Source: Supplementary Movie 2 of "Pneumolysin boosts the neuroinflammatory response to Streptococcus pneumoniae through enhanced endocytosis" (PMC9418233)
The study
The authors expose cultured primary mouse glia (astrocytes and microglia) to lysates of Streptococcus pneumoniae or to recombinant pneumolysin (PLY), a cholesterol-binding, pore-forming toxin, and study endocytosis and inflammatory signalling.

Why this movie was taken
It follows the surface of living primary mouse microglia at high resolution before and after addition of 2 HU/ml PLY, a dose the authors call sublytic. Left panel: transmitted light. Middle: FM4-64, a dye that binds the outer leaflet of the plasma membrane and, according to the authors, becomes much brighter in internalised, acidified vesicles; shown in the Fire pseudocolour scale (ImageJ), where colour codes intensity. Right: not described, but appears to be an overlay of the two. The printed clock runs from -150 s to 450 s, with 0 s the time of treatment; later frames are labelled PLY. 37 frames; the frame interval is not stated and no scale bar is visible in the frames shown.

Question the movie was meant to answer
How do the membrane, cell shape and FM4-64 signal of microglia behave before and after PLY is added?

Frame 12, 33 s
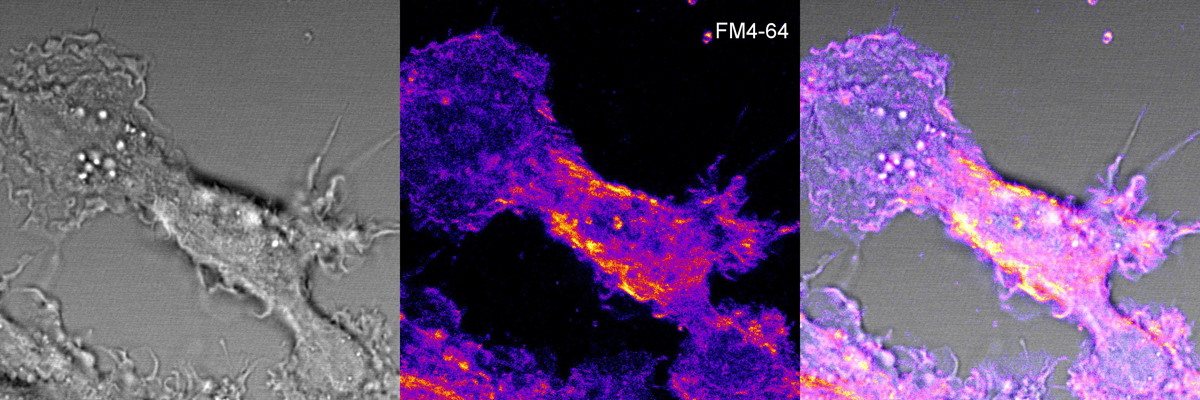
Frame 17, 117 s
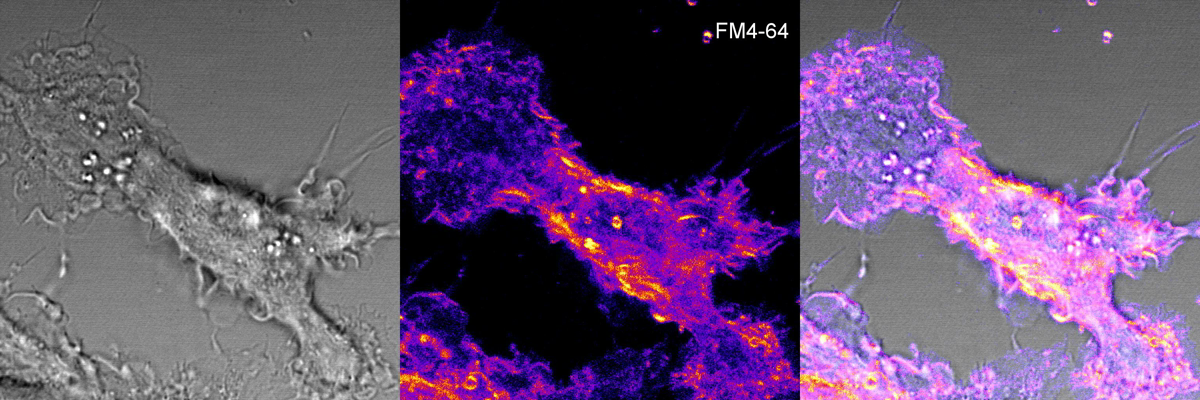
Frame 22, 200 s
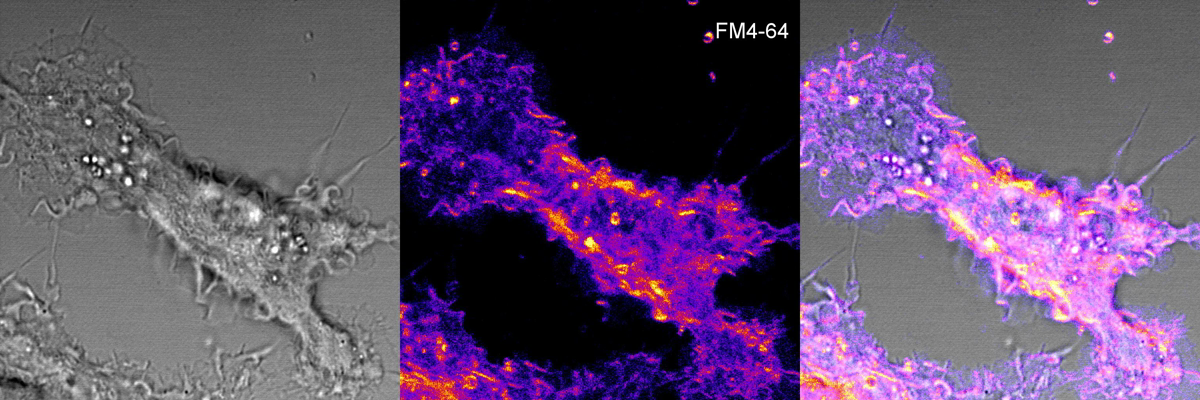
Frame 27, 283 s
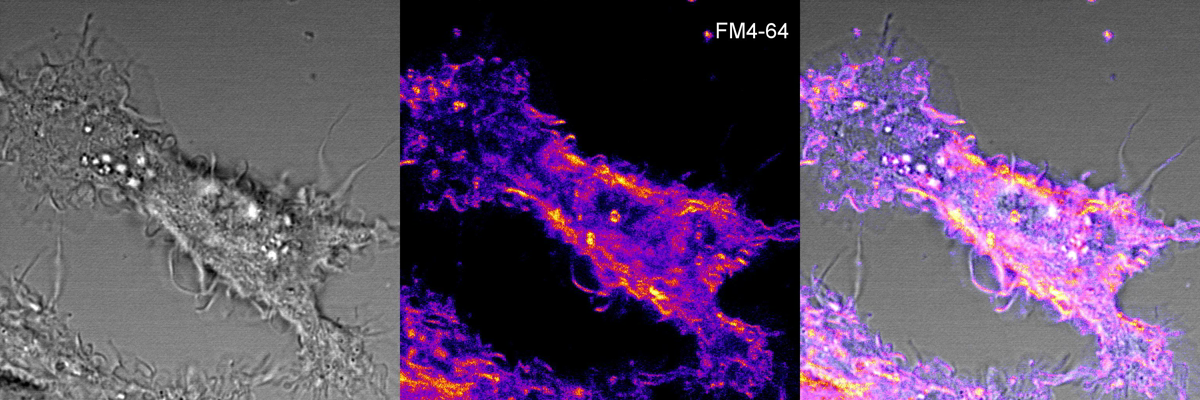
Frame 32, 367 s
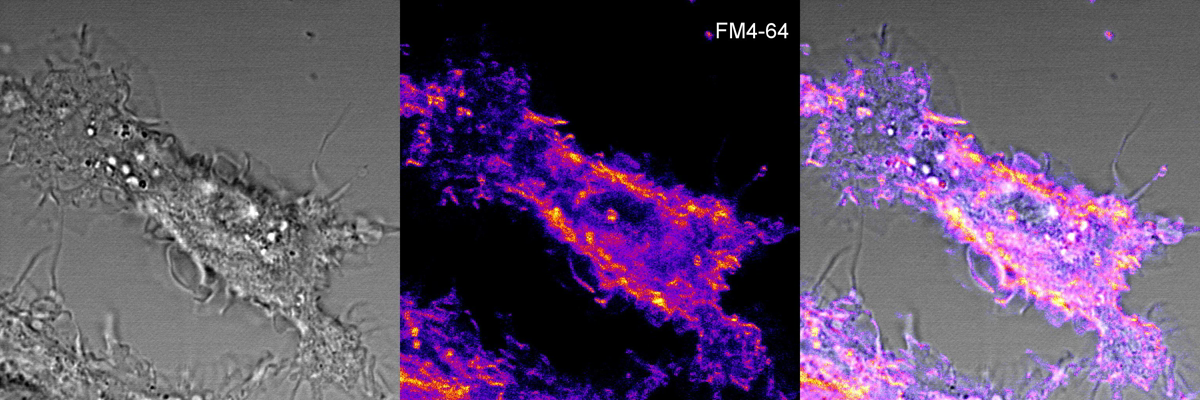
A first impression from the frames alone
Broad sheets convert into curled finger-like projections across several regions in the same period. Frames: scalloped lamellar edges give way to hooks, loops and bent rods. The neighbour's thin sheet breaks into a fringe at about the same period as the main cell's flanks become serrated. Inference: the shared timing suggests a common cue rather than a local ruffling cycle, such as loss of branched-actin support with bundled actin persisting, or buckling of excess membrane as the cortex contracts. The result is high membrane convolution without large blebs. Focus drift may expose more of these processes.

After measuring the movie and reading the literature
Toxin-treated microglial sheets retract, leaving curled fingers
In one movie of one microglial cell, both of its ruffled sheets pulled back toward the cell body within minutes of pneumolysin addition while curled finger-like processes appeared, a response this group had already described for pneumolysin-containing bacterial lysates.

The tests this claim most needs cannot be run: there is no vehicle movie, no actin marker and no z-stack, and neither other movie can stand in. Everything below comes from one field and chiefly one cell.

An untreated microglial lamella ruffles in all directions. After pneumolysin, both lamellae of this cell (2 of 2) draw inward together. Kymographs show existing ridges sliding toward the body from the first treated frames, about 3 um in 4-5 min. The printed clock puts treatment at frame 7, so the onset is earlier than the first reader's frame 12, which is about 75 s.

Focus is the main hazard. The field jumps and refocuses between frames 6 and 7. A debris particle shows that frames 7-25 cover roughly the untreated focus range and later frames do not. Within that range only one of five regions gains finger-like ridges beyond its untreated values: the lower-right lamella, 1.41-1.54 against 0-0.99. Hooks and loops are visible at the other lamella and the lower flank, but their density does not exceed untreated frames. The upper flank and the neighbour's sheet show no gain, and the neighbour already carries spikes at treatment and before. 'Several regions in the same period' therefore narrows to two retracting lamellae, with one clear fringe and some growing loops.

I tested whether fingers are residue of withdrawal. In the lower-right lamella they fill the zone being vacated, as retraction fibres would. But a finger at the upper-left lamella appears beyond the margin at frame 9, absent in frames 7-8, and lower-flank loops extend outward. Two of three groups thus include outgrowth or emergence into focus. The fairest account is coordinated retraction with fingers of mixed origin. A shared cue fits the timing; that it is the toxin, and that branched actin is lost or membrane buckles, is inference.

The source paper reports centripetal waves, shrinkage and more protrusions in EM, and its Fig. 5a shows this very lamella with unnamed projections. Supplementary figures S1 and S7-S12 do not show this experiment. The same group's 2019 paper describes shrinkage with 'post-retracted pseudofilopodia' in isolated microglia given pneumolysin-containing lysate, and astrocyte retraction under sublytic toxin was known earlier.

The response is real as retraction, narrower than claimed as finger conversion, and already known in kind. What remains is a faint apron at the old margin of one lamella, which may be no more than membrane leaving focus.

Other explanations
1. Active sheet-to-filopodium switch (first reader's main idea). For: new finger at frame 9 and growing flank loops, 2 of 3 groups traced. Against: dominant motion is inward sliding; finger density exceeds untreated in only 1 of 5 regions. Needs LifeAct/fascin/Arp2-3 imaging; not run by anyone here. About 0.17.

2. Focus drift exposing existing processes. For: frames 26-37 are outside the untreated focus range; the frame 9 finger could be one that came into focus; untreated processes exist. Against: lateral shifts of tens of pixels, and the lower-right fringe in focus-matched frames 15-25. As sole cause about 0.08; a contributor to the late frames almost certainly.

3. Buckling of surplus membrane. For: curled loops, no large blebs. Against: no tension or volume measurement of this cell; the paper's calcein curve shows slight late swelling (Fig. 7a). About 0.10.

4. Response to medium addition or ordinary ruffle cycling. For: the shift and gap at addition, only six untreated frames, no vehicle movie. Against: no sustained retraction in those six frames; published mock-treated microglia show small ruffles. About 0.05.

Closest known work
PMC6525981 (opened), nearest: same group, isolated mouse microglia. PLY-expressing capsule-deficient lysate gives substantial shrinkage 'with the formation of multiple post-retracted pseudofilopodia'; wild-type lysate gives shrinkage with ruffles synchronised toward the centre; mock gives small ruffles. What is left as new here: purified PLY alone, 15 s frames with FM4-64, both lamellae of one cell followed together. No new kind of response.
PMC3210454 (opened): sublytic PLY makes primary astrocytes and their processes retract within 30 min, blocked by cytochalasin D, pore-dependent. Other cell type, slower, no fingers in the passages read.
PMC3659287 (opened): PLY binds actin and promotes polymerisation; a possible mechanism, not this shape change.
PMC3978165 (not opened, title only): suilysin remodels endothelial cytoskeleton via RhoA and Rac1.

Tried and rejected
Residue-only reading of the fingers: tested in a check and rejected, since the upper-left finger appears de novo beyond the margin at frame 9 and flank loops extend. Automatic tip finder: jumps to the cell edge when the finger is faint (frames 11-14), so only frames checked by eye are quoted. FM thin-feature fraction: high before toxin in the upper-left lamella from patchy dim signal; not a finger count. Upper-left ridge density after frame 25: core mask splits, interior counted. Transmitted-light texture area: includes fingers and debris, so not cell area, but its small change in the lower-right lamella is reported as counter-evidence. First two particle checks sampled the wrong place; corrected in a check. Edge trace has single-frame jumps. Late three-region synchrony: confounded by focus.

